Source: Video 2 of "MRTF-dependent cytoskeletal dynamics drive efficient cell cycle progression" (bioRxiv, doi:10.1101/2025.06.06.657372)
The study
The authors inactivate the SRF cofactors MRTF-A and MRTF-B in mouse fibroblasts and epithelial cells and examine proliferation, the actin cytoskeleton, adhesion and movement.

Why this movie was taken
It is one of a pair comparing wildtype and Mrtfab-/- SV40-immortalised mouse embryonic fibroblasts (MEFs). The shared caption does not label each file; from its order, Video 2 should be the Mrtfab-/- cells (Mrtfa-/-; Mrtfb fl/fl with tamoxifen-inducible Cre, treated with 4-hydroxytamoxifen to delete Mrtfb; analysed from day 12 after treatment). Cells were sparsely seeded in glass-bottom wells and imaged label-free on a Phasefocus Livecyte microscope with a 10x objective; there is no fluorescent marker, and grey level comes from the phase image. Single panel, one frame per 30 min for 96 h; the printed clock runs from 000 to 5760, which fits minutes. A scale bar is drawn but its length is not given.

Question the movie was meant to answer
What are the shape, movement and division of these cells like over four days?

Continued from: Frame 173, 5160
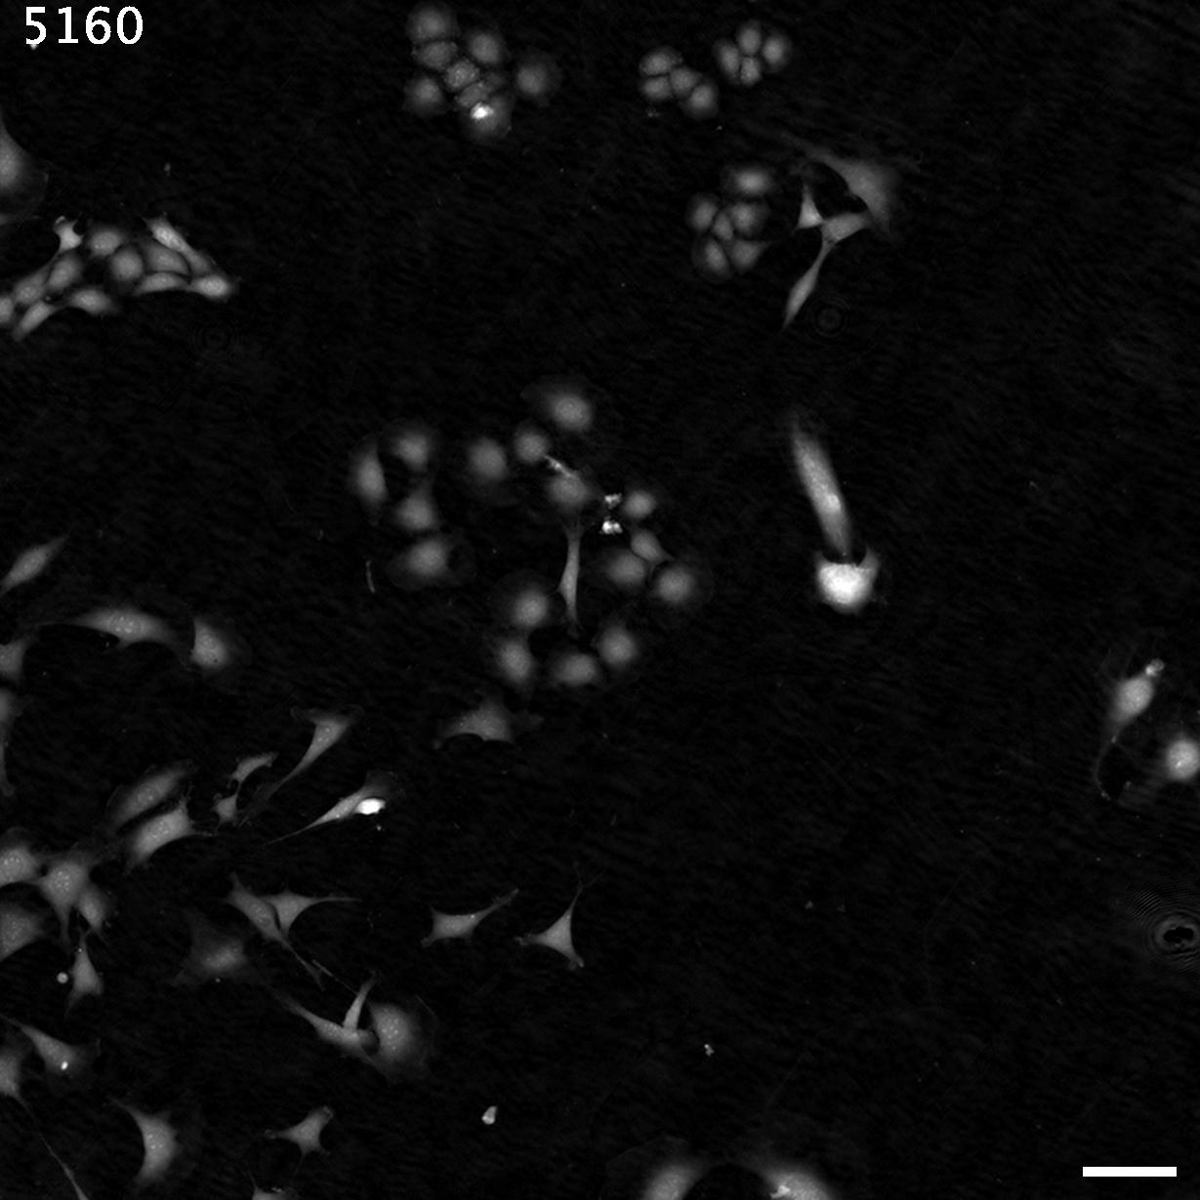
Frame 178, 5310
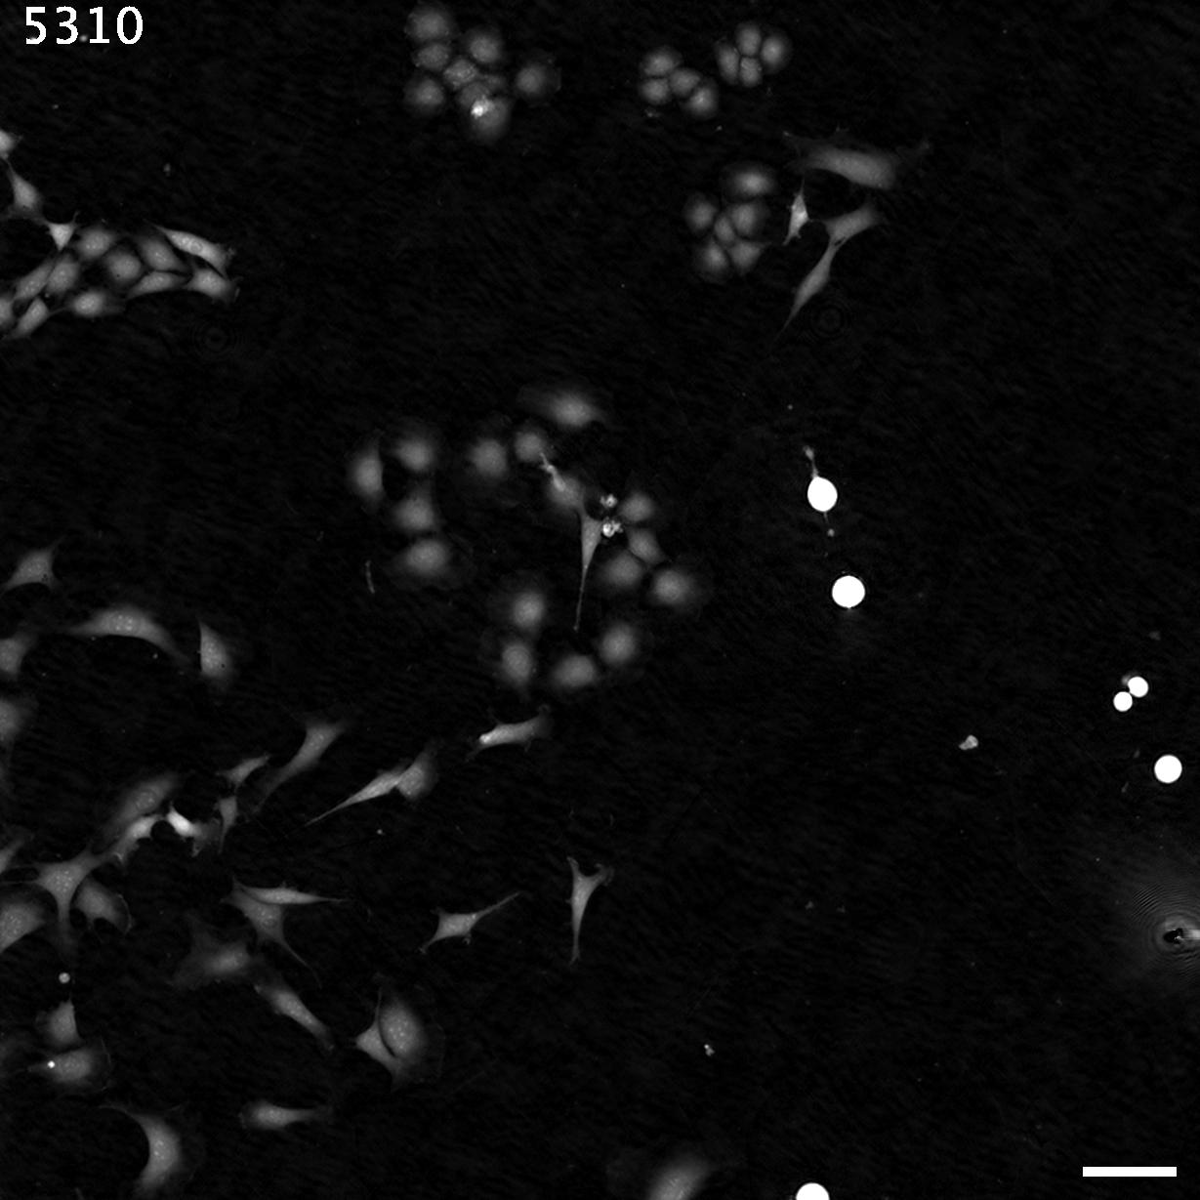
The large, slow cells at last enter mitosis. The lower member of the elongated pair was a sphere by 5220 and is still uncleaved, already slower than most divisions here. Its partner stayed long until 5250, then drew in to a tethered sphere by 5310, so it can release its adhesions and round up within an hour. At the right edge, two broad cells compacted together at 5250; one has cleaved, the other has not. A bottom-edge cell has also rounded. Large, perhaps polyploid cells may need longer to align chromosomes, but death or failed mitosis remains possible for the uncleaved spheres.

Polarised cells divide faster: one rounded at 5190, was two-lobed by 5250 and its daughters are re-spreading. A cell beside the upper-left cluster did likewise. The dense body on the slender cell re-spread by 5190–5220 without dividing, so that was recoil, not mitosis.

The wedge cell again has a broad front and thin tail, while its mid-field neighbours barely travel.

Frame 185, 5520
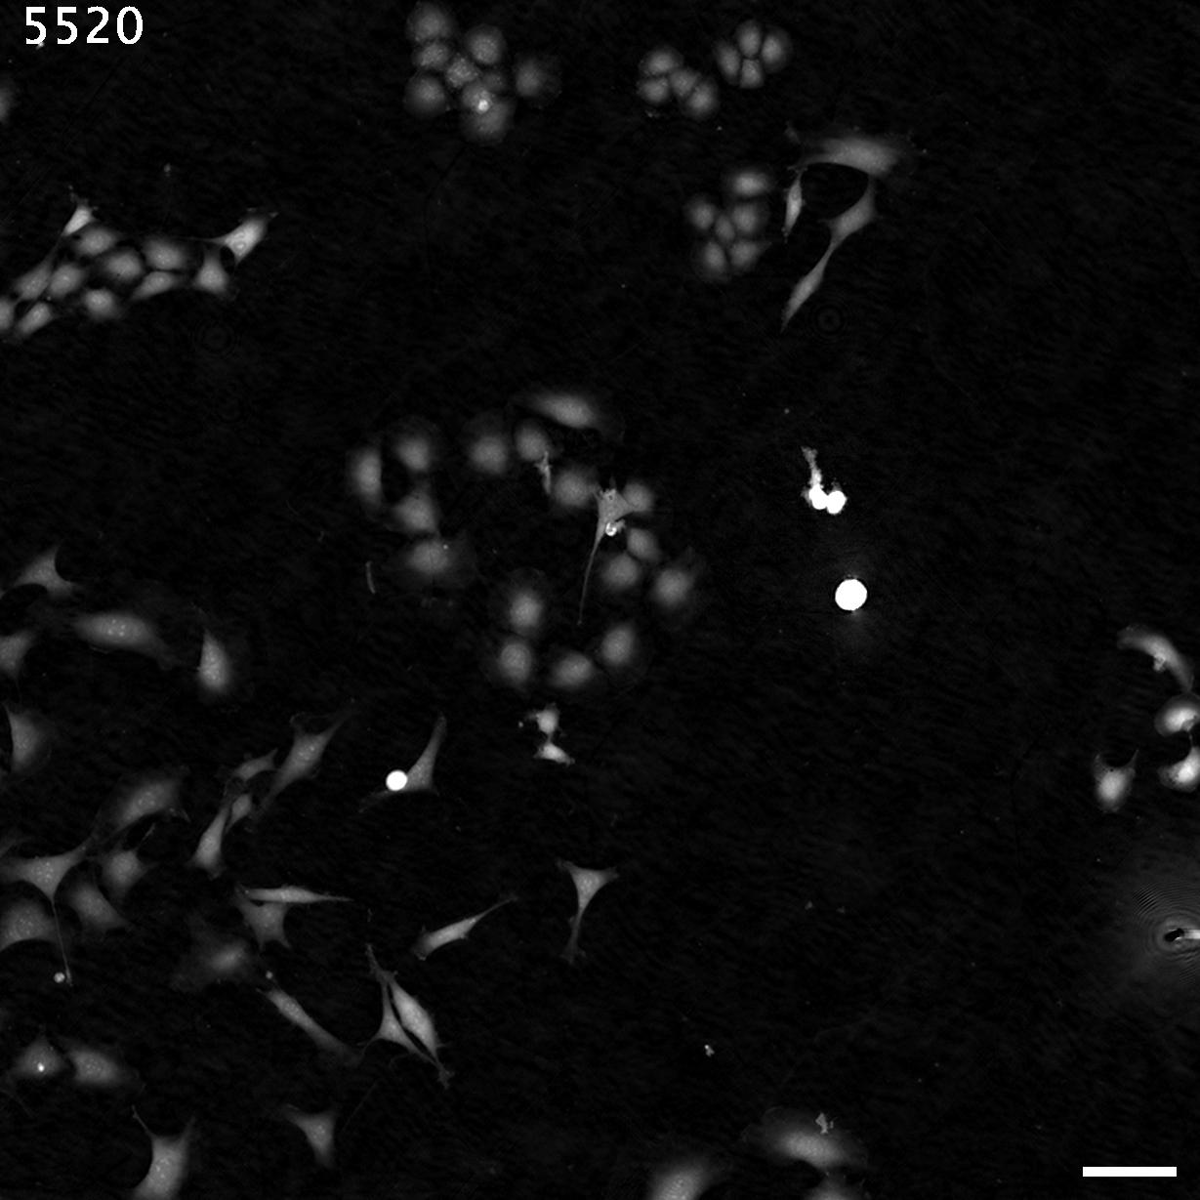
The cells now separate into prompt and delayed mitoses, so large size alone does not explain the delay. At the right edge, the uncleaved sphere had split by 5340, and both daughter pairs re-spread by 5460. The earlier pair was first linked by a thin strand, then parted, so death or failed mitosis no longer fits there. The bottom-edge sphere also re-spread, probably as two cells, though the edge cuts them off.

The long pair is different. Its lower member has stayed a smooth, uncleaved sphere for about 5 h, probably held in mitosis by the spindle checkpoint. Its partner, rounded later, broke into lobes by 5490, with irregular material along its tether: blebby or abnormal cleavage, or death, and re-spreading should decide.

A polarised cell below the mid-field was a sphere at 5460, cleaved by 5490 and is already re-spreading; another nearby has just rounded. Elsewhere, the two overlapping lower cells have become parallel spindles, while mid-field cells and clumps barely travel.

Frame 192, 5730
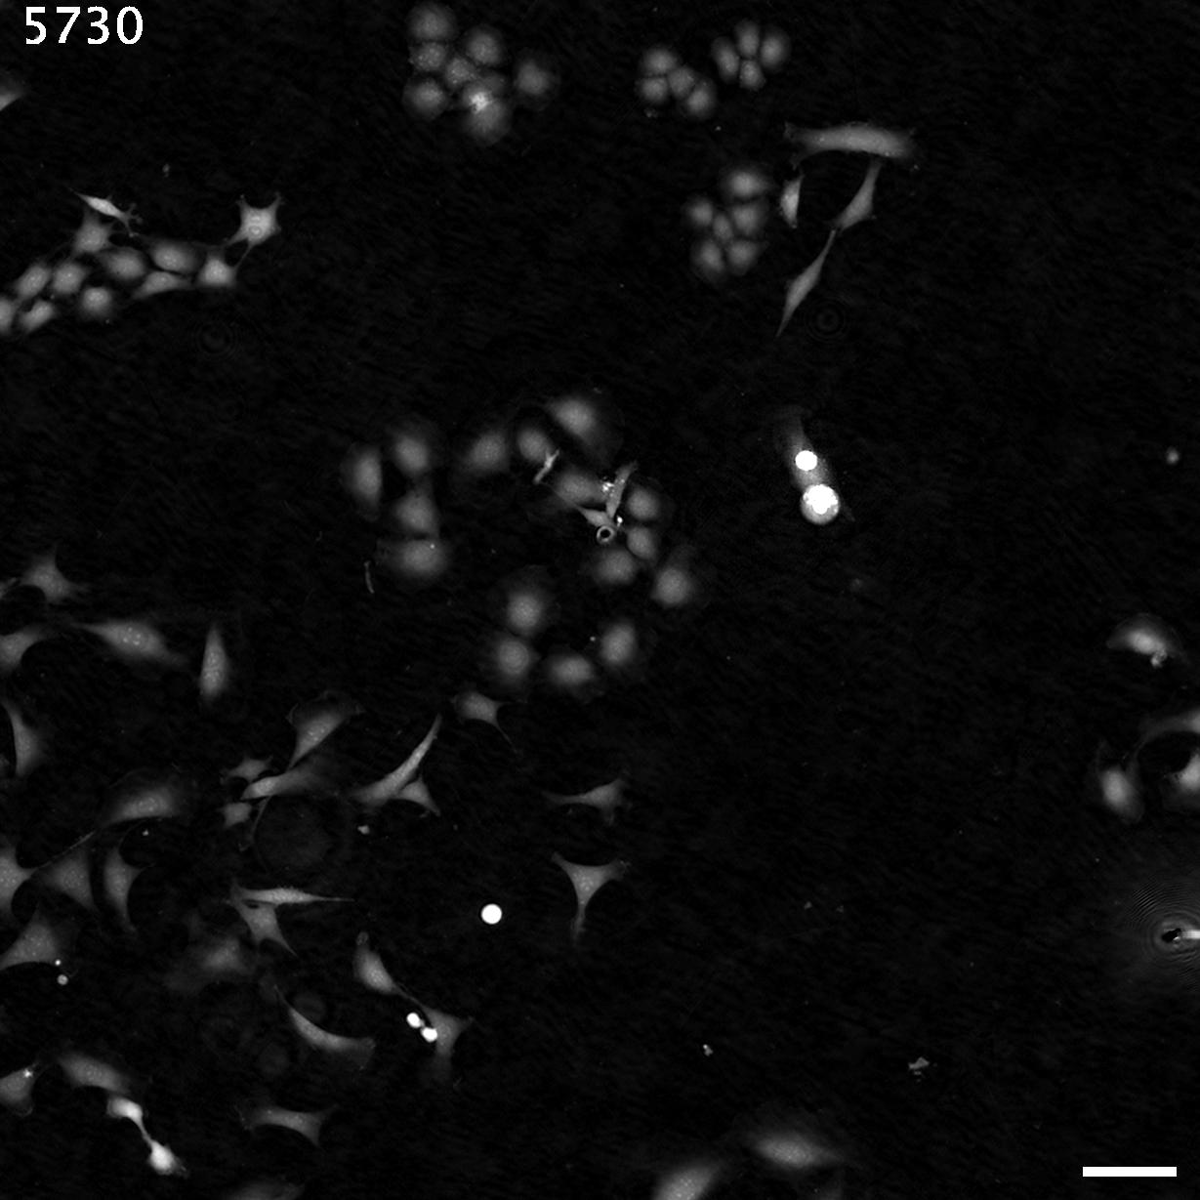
The polarised cells near the end of four days of filming in a burst of prompt mitosis. The sphere beside the triangular cell cleaved by 5550 and its daughters had spread by 5640. Of the two parallel spindles, one was a sphere at 5550 and had split by 5580; the other rounded by 5700 and has two small lobes at 5730. The wedge cell among the mid-field cells lost its long tail and cleaved by 5640, and its small daughters are flattening there. A bottom-left cell also divided, and its linked daughters are elongating. A slender cell, spread at 5670, is now a sphere. Below the mid-field, the earlier daughters parted on a thinning link and polarised, while the unpolarised mid-field cells barely travel.

The long pair's two members now have different fates. The upper one, lobed at 5490, put out thin processes by 5550–5610 and had stretched into a single elongated cell by 5670, with one small dense ball on it. It therefore left mitosis and re-adhered without giving two equal daughters, through slippage or very unequal cleavage. The lower one has stayed an uncleaved sphere for about 9 h. It lost its place between 5580 and 5610, sliding more than one diameter, and now rests on its partner, so it is barely attached. Cells held in mitosis are known either to die or to slip out of it (PMC9520339); which will follow here is open.

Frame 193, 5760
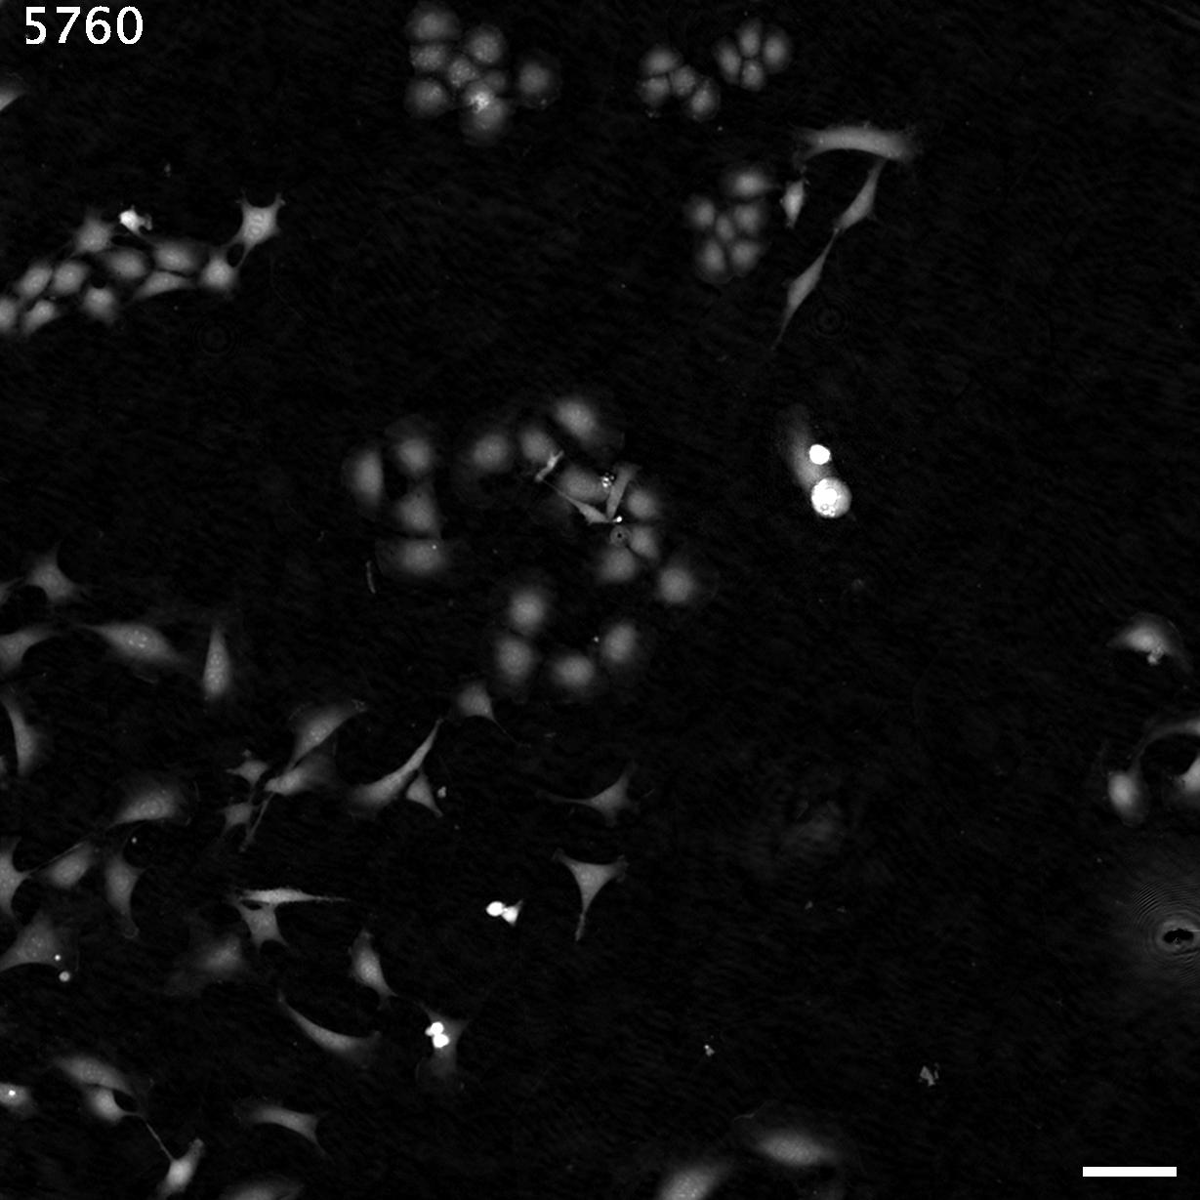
The polarised cells are still dividing and repolarising as filming ends. The sphere below the mid-field cells has cleaved within 30 min, and one daughter is already angular, so it is probably re-adhering. The linked bottom-left daughters pulled apart on a long thin strand, and one wedge daughter sent a narrow process between mid-field cells that barely moved. The two small lobes from the parallel spindles stayed dense and shifted onto a neighbour, so they have not yet re-spread. In the upper-left cluster, a slender cell abruptly compacted, through mitotic rounding or recoil.

In the long pair, the upper member remains spread, while the small ball and the large sphere resting on it shifted together and the sphere looks granular at its rim. For the sphere, weak attachment and death now seem likelier than recovery; its partner has already re-adhered.

Overall, these probable Mrtfab-/- cells can proliferate for four days, but slowly, and many broad or compact cells took two to three days to divide at all. Many spread without sustained polarity or dispersal, but the polarised minority shows this is not uniform; incomplete deletion is untested, and attributing either behaviour to MRTF loss needs the wildtype movie.

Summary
Fibroblasts move by coupling front protrusion to adhesion, contractility and rear release. MRTFs sense G-actin and control cytoskeletal genes, and cancer-associated fibroblasts need them for contractility (PMC5795783). Caption order suggests these cells lack MRTF-A/B.

Cell number in view rose from about 37 at 000 to 90–100 at 5760, a doubling in roughly 70–75 h, with some cells crossing the edges. The long-established polarised cells divided early (000–1080, one more near 1710), mainly migrated until about 3600, then divided often. Some compact cells elongated, joined them and first divided at 3120–3540. Their long tails released late, sometimes with recoil (3990, 4620–4650, 4950). Three mid-field cells divided at 1200–1800, the other two only at 2820–3480, and second divisions began at 3690. Their daughters were briefly angular, then returned to thick centres with thin skirts. Compact clumps grew largely in place. Most divisions took one to three hours, but the large long pair, rounded at 5190–5310, did not divide normally.

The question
The movie shows three recurring forms: compact clumped cells, broad unpolarised cells, and polarised cells with long tails (000, 2610, 3990, 4980, 5760). All can divide, slowly. Over 10 h, polarised cells moved a net distance about three times that of mid-field cells and ten times that of the topmost clumps (medians). In the companion movie, by caption order wildtype, cells are nearly all elongated, moved about twice as far as the polarised cells here, and approached confluence. In the sparsely seeded control of the re-expression experiment, cells also disperse and fill the field, whereas its 4OHT-treated counterpart forms small clumps like these. Clumping, weak polarity and poor travel therefore probably reflect MRTF loss. These are single fields, the companion began much denser, and each cell's genotype is unknown.

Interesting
1. Shape and motility often run in families, but can switch. A polarised cell entered the mid-field group by 4740, divided there by 5640 and gave slender daughters while its neighbours stayed round; yet the compact clump beside the polarised group elongated and dispersed after 1680. Incomplete Mrtfb deletion, clonal variation or a reversible state could explain this; moderately sure of the pattern. Track lineages, then stain for MRTF-B or genotype single-cell clones.

2. Cycles are long and uneven. Mid-field daughters took about 35–53 h, the crescent pair about 54 h, and the pairs beside the topmost clump did not divide for the first 65–73 h. Even sisters differed by many hours. Weak spreading may delay cell-cycle entry; the delay is clear, the cause a guess. Use a FUCCI reporter and dry-mass tracking, and vary spread area with micropatterns.

3. The long pair made the largest mitotic spheres seen, about 1.1–1.8 times the diameter of the others measured. One re-spread by 5670 as a single cell with a small dense ball, suggesting slippage or unequal cleavage; the other was still an uncleaved, poorly attached sphere after about 9 h. Size alone is not the cause, since the large right-edge cells divided promptly. Delay is clear, mechanism unsure, and two cells are too few to generalise. Image DNA, spindle and a death marker for longer, scoring ploidy, and compare wildtype.

